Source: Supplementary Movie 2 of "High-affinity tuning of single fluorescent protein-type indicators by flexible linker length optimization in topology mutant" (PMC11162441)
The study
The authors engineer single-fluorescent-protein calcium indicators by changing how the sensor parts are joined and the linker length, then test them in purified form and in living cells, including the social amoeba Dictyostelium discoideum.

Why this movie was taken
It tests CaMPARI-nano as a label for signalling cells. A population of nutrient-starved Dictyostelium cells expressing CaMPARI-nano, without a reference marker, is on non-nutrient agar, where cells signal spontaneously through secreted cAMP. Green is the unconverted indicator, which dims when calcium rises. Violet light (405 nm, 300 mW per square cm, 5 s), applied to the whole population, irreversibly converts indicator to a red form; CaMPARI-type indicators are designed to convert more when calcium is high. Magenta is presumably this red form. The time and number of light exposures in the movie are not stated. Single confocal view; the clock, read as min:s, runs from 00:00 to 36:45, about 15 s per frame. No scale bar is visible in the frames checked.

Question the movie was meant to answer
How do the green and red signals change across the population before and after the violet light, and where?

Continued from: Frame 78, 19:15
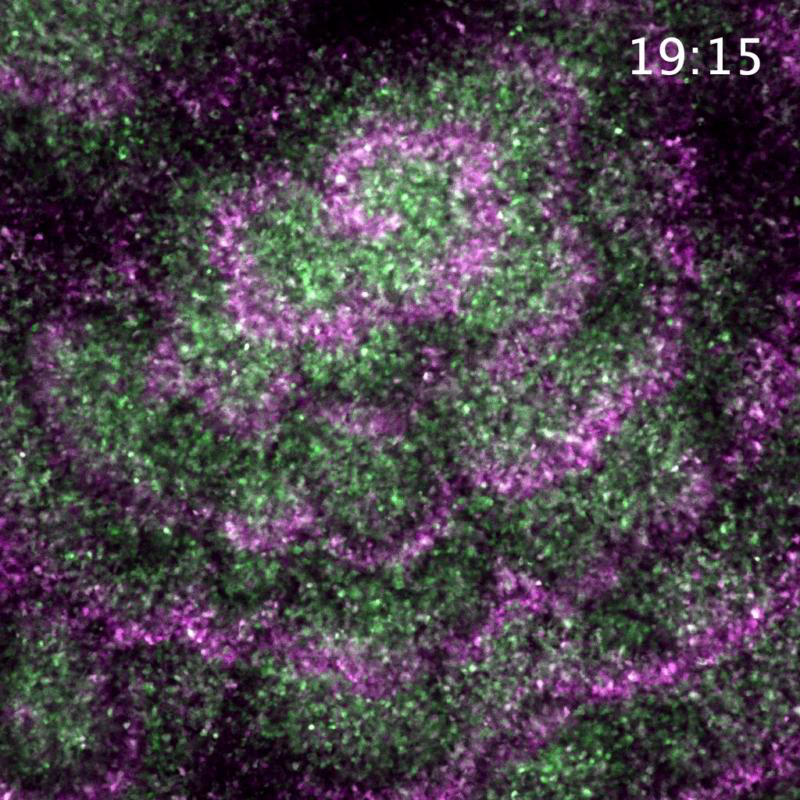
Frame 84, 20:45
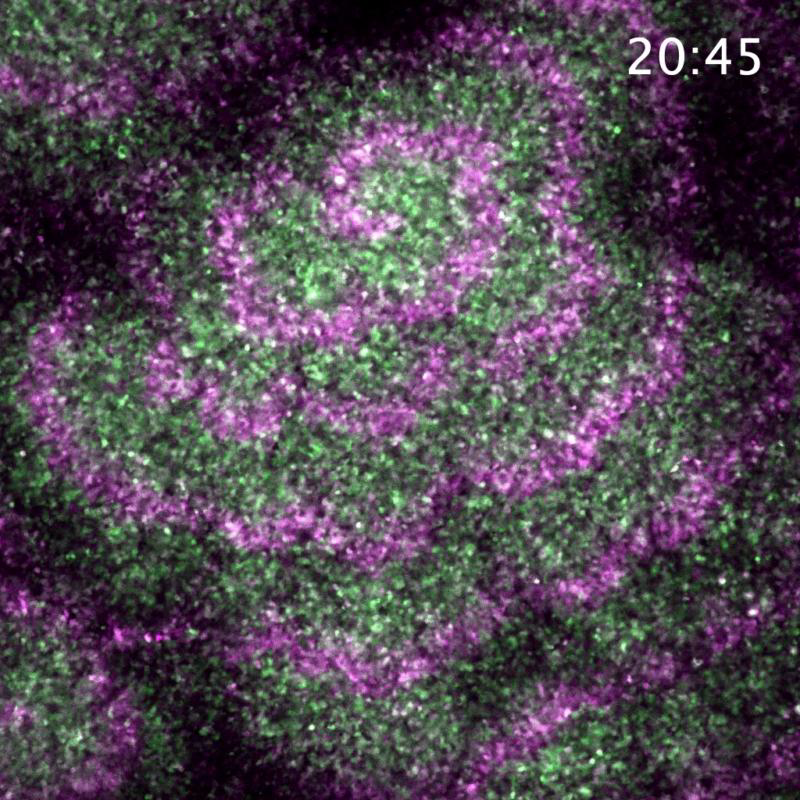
The starved cells are finishing this round of firing: the fronts run outward to the lawn's edges, and the cells behind them return to rest. In the lower right, the pointed remnant of marked cells fades by about 20:00 with no front emerging beyond it, again as expected if colliding waves cancel. The front then dims the outermost marked band progressively, while cells it passed earlier begin to regain signal.

As calcium presumably falls, converted CaMPARI-nano returns in the strip below the core, the arc beneath it and the left outer band, all near their original places. The record from 09:15 has therefore survived a full wave, and its cells have moved little.

The core and lower-right focus still show no second pulse, about 6 minutes after they began firing. That exceeds the earlier cycle of about 4 min 15 s and fits loss of the rotating spiral: in other Dictyostelium lawns, circular waves reach cells every 5 to 9 minutes, and spirals more often and more regularly (PMC10027319). Slower recovery after the light could also explain it.

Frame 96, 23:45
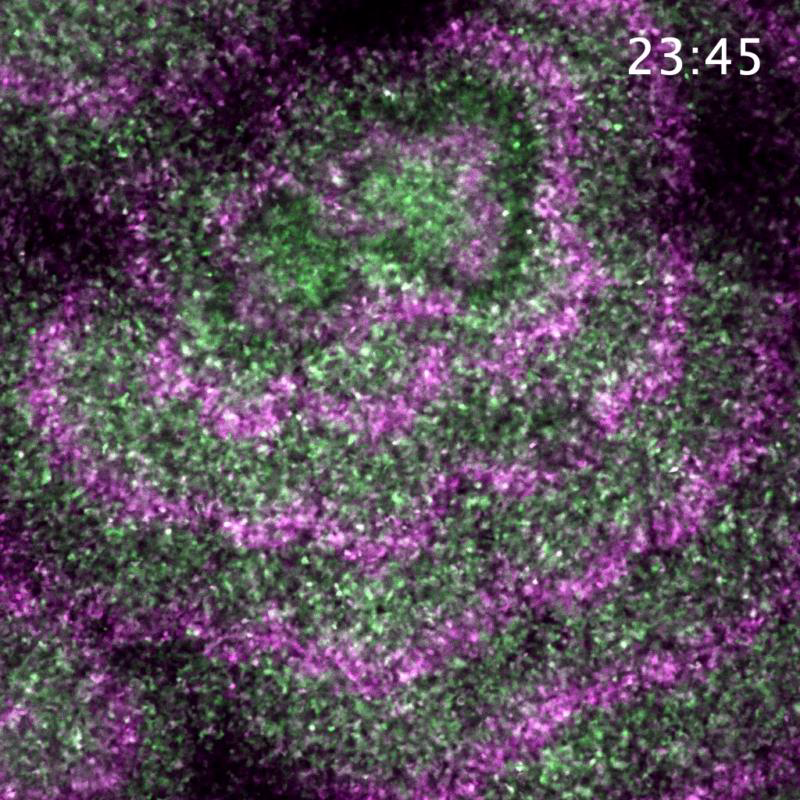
The starved cells begin a second round of relay from nearly the same places as the first, so the origins that emerged after the violet light now behave like repeating pacemakers. Cells inside the hook's curve dim from about 21:45, and a patch to its left follows by 22:15. Both patches spread, the hook fades between them by 23:45, and a dim front moves beyond the core's right side. The lower-right focus also fires again, interrupting the old outer band.

The core's roughly 7-minute repeat is slower than the original 4 to 4.5 minutes, and no rotating arm is visible, which further favours pacemakers over a re-formed spiral. Slow post-light recovery remains possible.

Behind the fronts in the core, unconverted CaMPARI-nano brightens first while the converted form stays weak, probably because the converted form releases calcium more slowly or binds it more tightly. Farther out, where the first wave has passed, marked bands regain signal in place.

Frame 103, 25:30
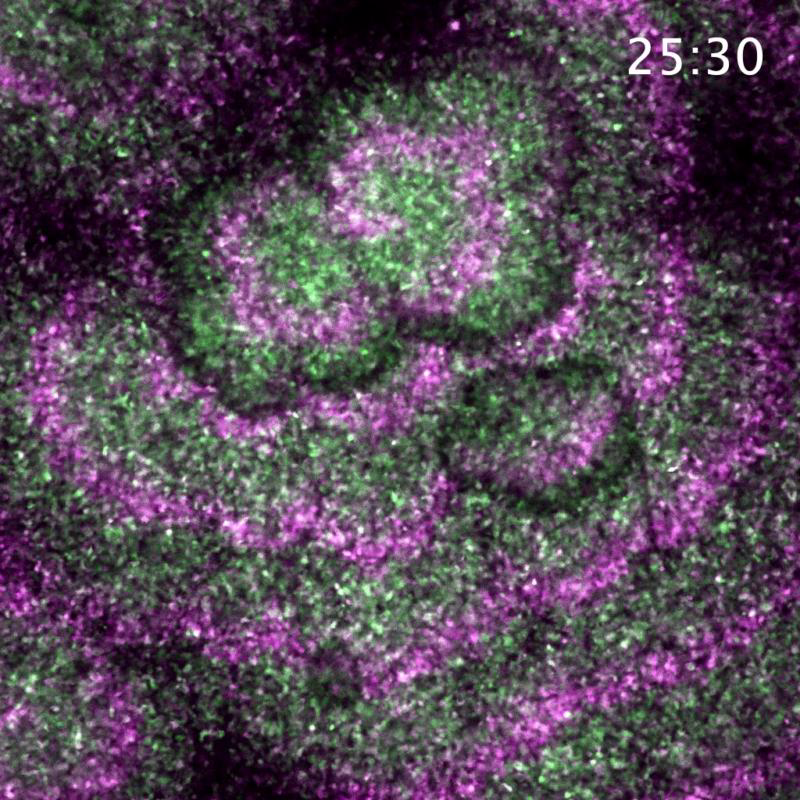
The starved cells carry the second round outward as closed rings, again without a rotating arm. The two core fronts meet below the hook: marked cells between them fade by about 24:30, and by 25:00 their outer edges form one lobed front. No front re-enters the core, as expected if both flanks run into refractory cells. This front then dims part of the first marked band right of the core.

The lower-right focus also expands into a clear ring, and the piece of old band inside it regains converted CaMPARI-nano in place. Marked cells still separate the two fronts, so they have not fully collided.

Just behind each front lies a rim where unconverted indicator has recovered but the converted form has not; the hook, nearer the origin, has almost fully returned. This repeated sequence supports slower recovery of the converted form as calcium falls. A small dim patch in the lower outer band from about 24:45 sits where cells began firing near 15:30 in the first round, so it is probably the same origin returning after about 9 minutes.

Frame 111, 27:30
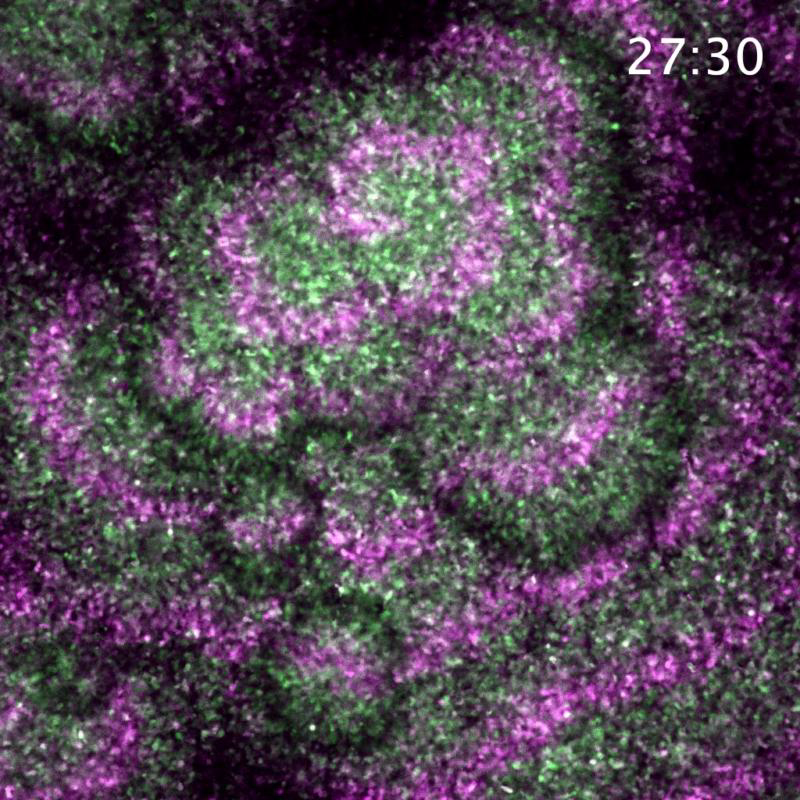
The starved cells bring two more origins into the second round, so the lawn is now divided among several competing sources. The patch in the lower outer band opens into a ring by 26:30 and keeps widening, confirming it as an origin. Another appears in the left part of the marked arc by about 26:00 and is a ring by 26:45. Both lie ahead of the core front, so local cells fired before that wave reached them. Both also stand where cells first fired at about 15:30 to 16:30 in the first round, so the same sites are repeating at intervals of about 9 minutes, slower than the core.

The core and lower-right fronts now collide. Marked cells between them fade by about 27:15 with no front crossing into the other's territory, while the outer edges join into one front on the right. A piece of the arc remains bright, hemmed in by approaching fronts and apparently not yet fired.

Inside the rings, converted CaMPARI-nano returns in place, including the first band right of the core. The core has not fired again and no rotating arm is visible.

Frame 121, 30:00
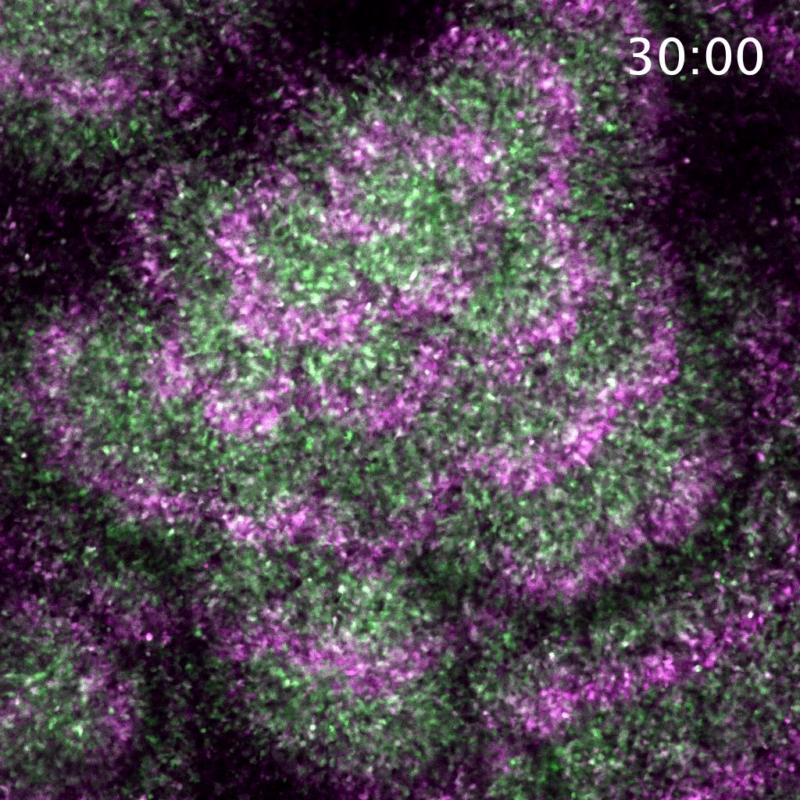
The starved cells nearly complete their second round as the remaining unfired islands are consumed. Dim fronts close around the bright piece of marked arc below the core; it shrinks to scattered cells by 28:45 and has faded by 29:15, with no front emerging beyond it. That again fits cancellation between refractory territories. The lower outer-band ring widens until its upper side merges with the core's front, while the lower-right front crosses the old band and runs on into the lawn beyond.

Behind these fronts, calcium probably falls and converted CaMPARI-nano returns in place: in the arc's left part first, then in the lower-right band, and only faintly so far where the trapped island stood. The record has thus largely survived a second wave.

By 30:00, marked cells on the right side of the hook's curve dim. This may start a third core pulse, about 8 minutes after the second began, but it must spread to confirm that. The slow repeat still favours pacemakers over a spiral.

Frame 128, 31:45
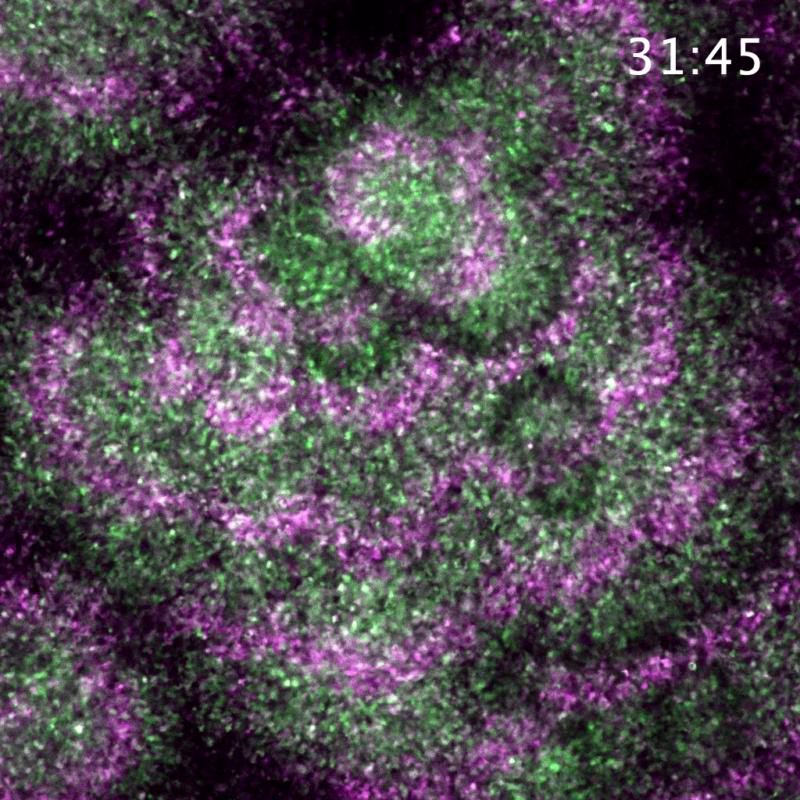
The starved cells launch a third round of relay, and the dimming seen in the hook's right side at 30:00 spreads, confirming a new core pulse about 8 minutes after the last. By 30:30 much of the hook has faded; by 31:00 the front is moving outward above and to the right of the core, and by 31:45 it rounds the lower side too. The cells to the left and a patch below dim later, from about 31:15, so this time the right side seems to lead. Either the wave reached those cells or local pacemakers fired late.

The lower-right focus starts to dim again by 30:45 and becomes a small ring that cuts the old band again, close to its first and second positions. The core's leading cells, however, lie lower and farther right than in those rounds, and several small patches start almost together before merging. Slow repeats from spreading, closed fronts fit a cluster of pacemaker cells in which the leader can change, rather than a rotating arm.

Inside the core, unconverted CaMPARI-nano recovers, and the converted form returns to the hook's left side by 31:00 and strengthens on its right by 31:45. The mark therefore survives another calcium rise.

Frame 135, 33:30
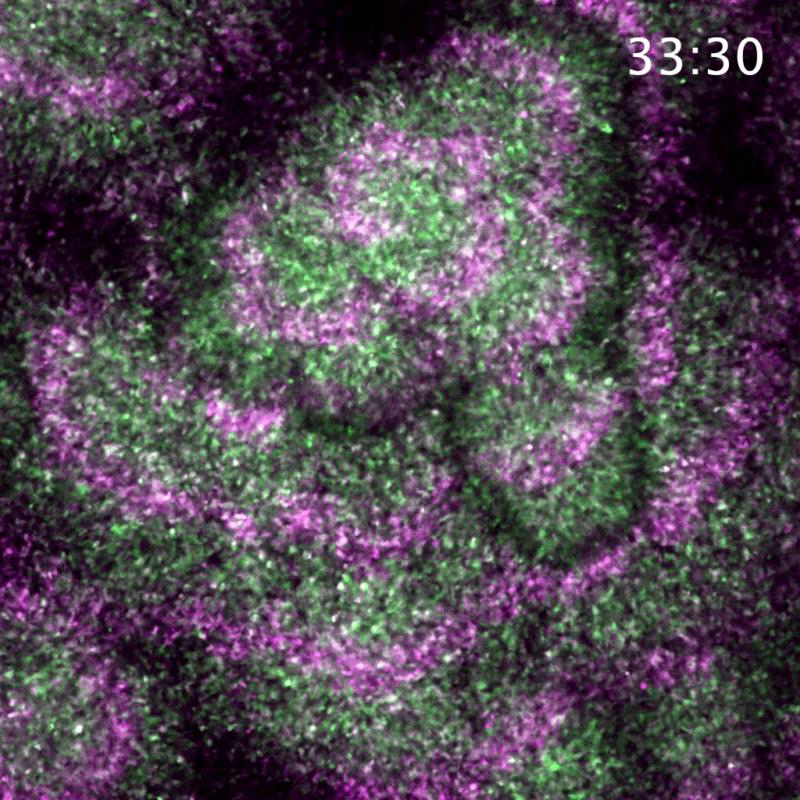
The starved cells carry the third round outward, and the core and lower-right fronts collide again. Marked cells between them fade by about 32:15, no front crosses into the other's territory, and by 33:30 the outer edges join on the right. The core's left side fires too: its marked cells dim by 32:15 and recover by 33:00, with a dim front moving beyond them. The patch below spreads and dims most of the marked arc by 33:00, leaving one bright piece to the left still unfired.

Cells in the collision strip had last faded about 5 minutes earlier, so they can respond again well within the core's 8-minute cycle. That weakens slow recovery as the cause and suggests pacemaker timing sets the slow pace. The lobed front shows no rotating arm.

Behind it, converted CaMPARI-nano returns in place: the hook, the arm above and right of it, and the old band inside the lower-right ring. The record is thus surviving a third wave.

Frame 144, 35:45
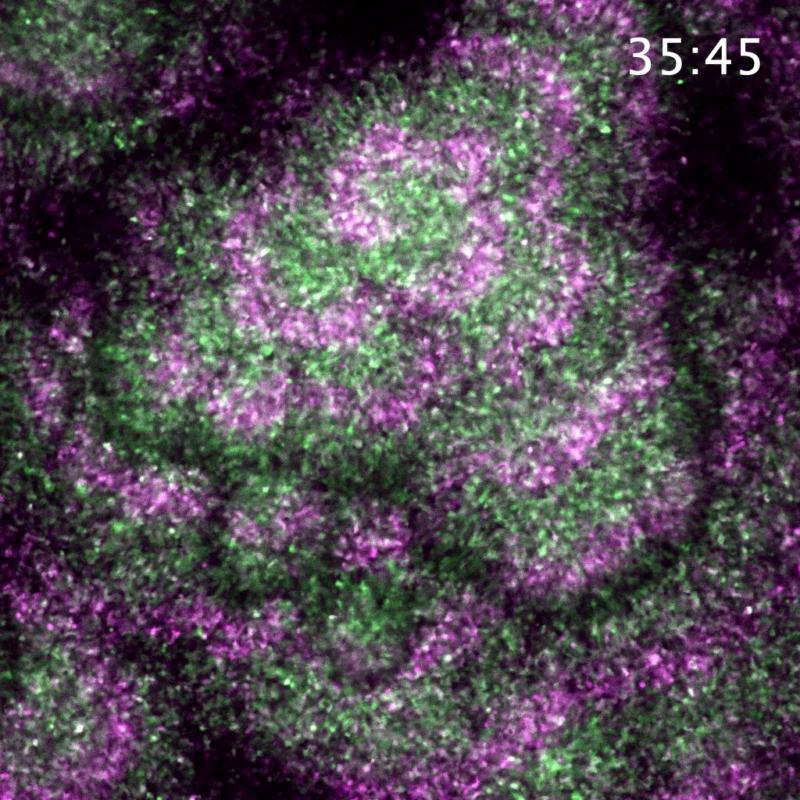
The starved cells let several origins outside the core fire in the third round. A source in the upper-left lawn opens by 34:00 and spreads until its neighbouring marked band fades, about 9 minutes after cells there last fired. Cells in the left part of the lower arc dim by about 34:30 to 35:00, at the same site that fired near 16:00 and 25:30, so it now behaves as a repeating pacemaker, slower than the core. A patch just above the lower outer band is clear by 35:00 and spreads to interrupt that band by 35:45. It lies nearer the core than the site that fired in the band itself near 15:30 and 24:45, so a different group of cells has probably taken the lead there.

The core front has meanwhile crossed the left unfired piece, which fades by 34:00 and regains converted CaMPARI-nano in place by 35:00. Marked bands on the right and lower right also recover as their joined front moves outward.

A small piece of the lower arc stays bright, shrinking between converging fronts, probably still unfired. The core stays bright, with no fourth pulse or rotating arm, as its 8-minute repeat predicts.

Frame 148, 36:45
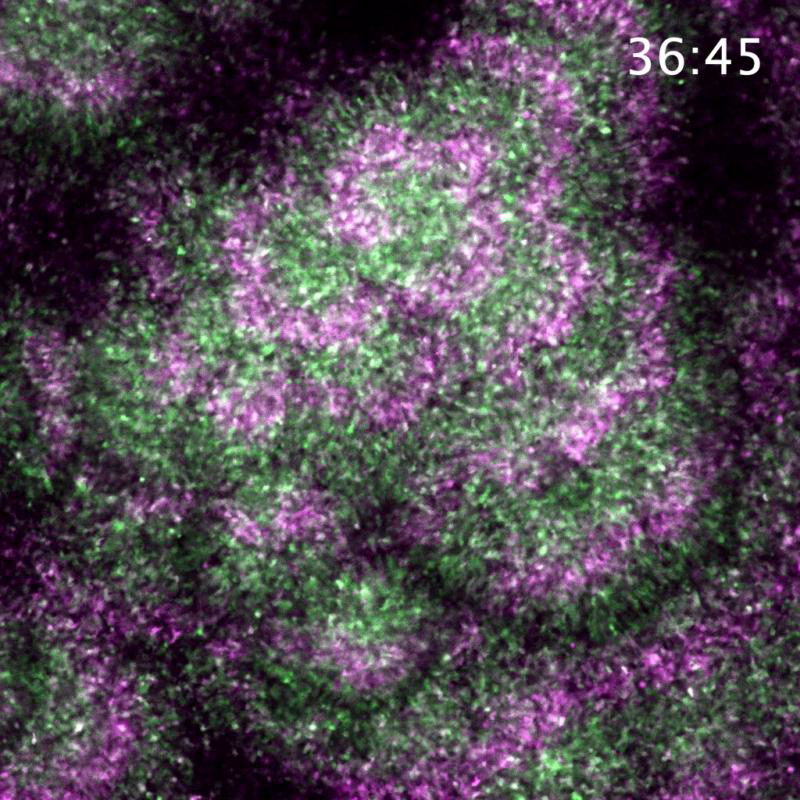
The starved cells are closing out the third round as the movie ends. The trapped piece of lower arc shrinks from its edges to a few cells by 36:30 and has faded by 36:45, with no front emerging beyond it, again fitting cancellation. The lower outer-band ring widens, dimming the marked cells on either side while those at its lower edge regain converted CaMPARI-nano by 36:30. The marked band beside the upper-left source also returns, while the band piece left of the arc fades as fronts reach it.

The core has not fired again, within its 8-minute repeat. Part of the old band at the lower-right focus dims by 36:45, possibly an early next pulse, but it has not spread enough to confirm.

The 09:15 record is still readable 27.5 minutes later, after three rounds of relay, with calcium-linked dimming only masking the mark temporarily. Its cells have kept their order but not quite their places: by now the bands lie about 8% of their spacing closer to the core than when written, by the same distance near and far. Shrinking agar would move distant bands more, so this is probably slow chemotaxis toward the core, and cells near the outer fronts look elongated along the direction of wave travel.

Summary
Starved Dictyostelium cells relay cAMP: each stimulated cell secretes more, then becomes refractory, so pulses travel as waves. CaMPARI-nano probably reports the accompanying calcium rise by dimming. Before violet light, a single spiral arm turned counterclockwise in the core about every 4 min 15 s and fed dim bands outward. At 09:15, converted indicator appeared along the arm and its outer bands, freezing the spiral in place. The mark brightened mostly by 12:15, and no travelling wave was visible. After a few local false starts, many separate origins fired from about 14:30. Further core rounds began near 21:30 to 21:45 and 29:30 to 30:00, so the core repeated every 7 to 8 minutes and some outer sites every 8 to 9. Fronts disappeared where they met, as expected when each runs into refractory cells. Each wave temporarily dimmed the converted form too, but the marked pattern returned. It was still readable at 36:45, although its bands had broadened and shifted slightly inward. Whole-lawn gathering into mounds was not seen.

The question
The movie answers this clearly for the spatial pattern, but only partly for calcium itself. Before violet light, cells carried unconverted indicator with travelling dim bands (04:45 to 09:00) and almost no converted form (00:00). At 09:15, unconverted signal fell by about three-quarters across the lawn and converted signal appeared in nested bands where cells had been dimmest at 09:00. The unconverted average was back by 10:15, so most of that loss was reversible. Cells between bands converted too, roughly 60% as much, so the mark is graded. Later, both forms dimmed in new fronts, while the mark returned near its original places (18:15, 27:30, 36:45). With no reference marker or stated exposure details, cell-shape change, bleaching and photoswitching cannot be fully excluded here. A companion movie of the study helps: in other lawns, BGECO-nano, from a family of indicators that brighten with calcium, shows bright spiral bands where CaMPARI-nano shows dim ones, which favours calcium over shape.

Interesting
1. Separate, slower origins replaced the spiral after a pause of about 5 minutes. A light-triggered calcium rise in every cell may have synchronised them, erasing the spiral and letting pacemakers take over; the brief loss of unconverted signal could be that rise or photoswitching. The slower rhythm fits other lawns, where circular waves reach cells every 5 to 9 minutes and spirals more often (PMC10027319). The change is clear, but the cause is only moderately likely without a control. Test: unlit lawns, cells lacking the indicator under violet light, and local illumination, all with a cAMP reporter.

2. Behind fronts, unconverted indicator recovered slightly before the converted form, which also dimmed more deeply. The converted form may bind calcium more tightly or release it more slowly. The order recurred, so confidence is fairly high; the mechanism is uncertain. Test: measure affinity and release kinetics of both purified forms.

3. By 36:45, marked bands lay about 8% of their spacing closer to the core than when written, and some peripheral cells looked elongated along the direction of wave travel. The shift started only after waves resumed and was similar near and far, which fits early chemotaxis; shrinking agar would move distant bands more. Confidence is moderate to high. Test: track sparse nuclear-labelled cells with fixed beads in the agar.

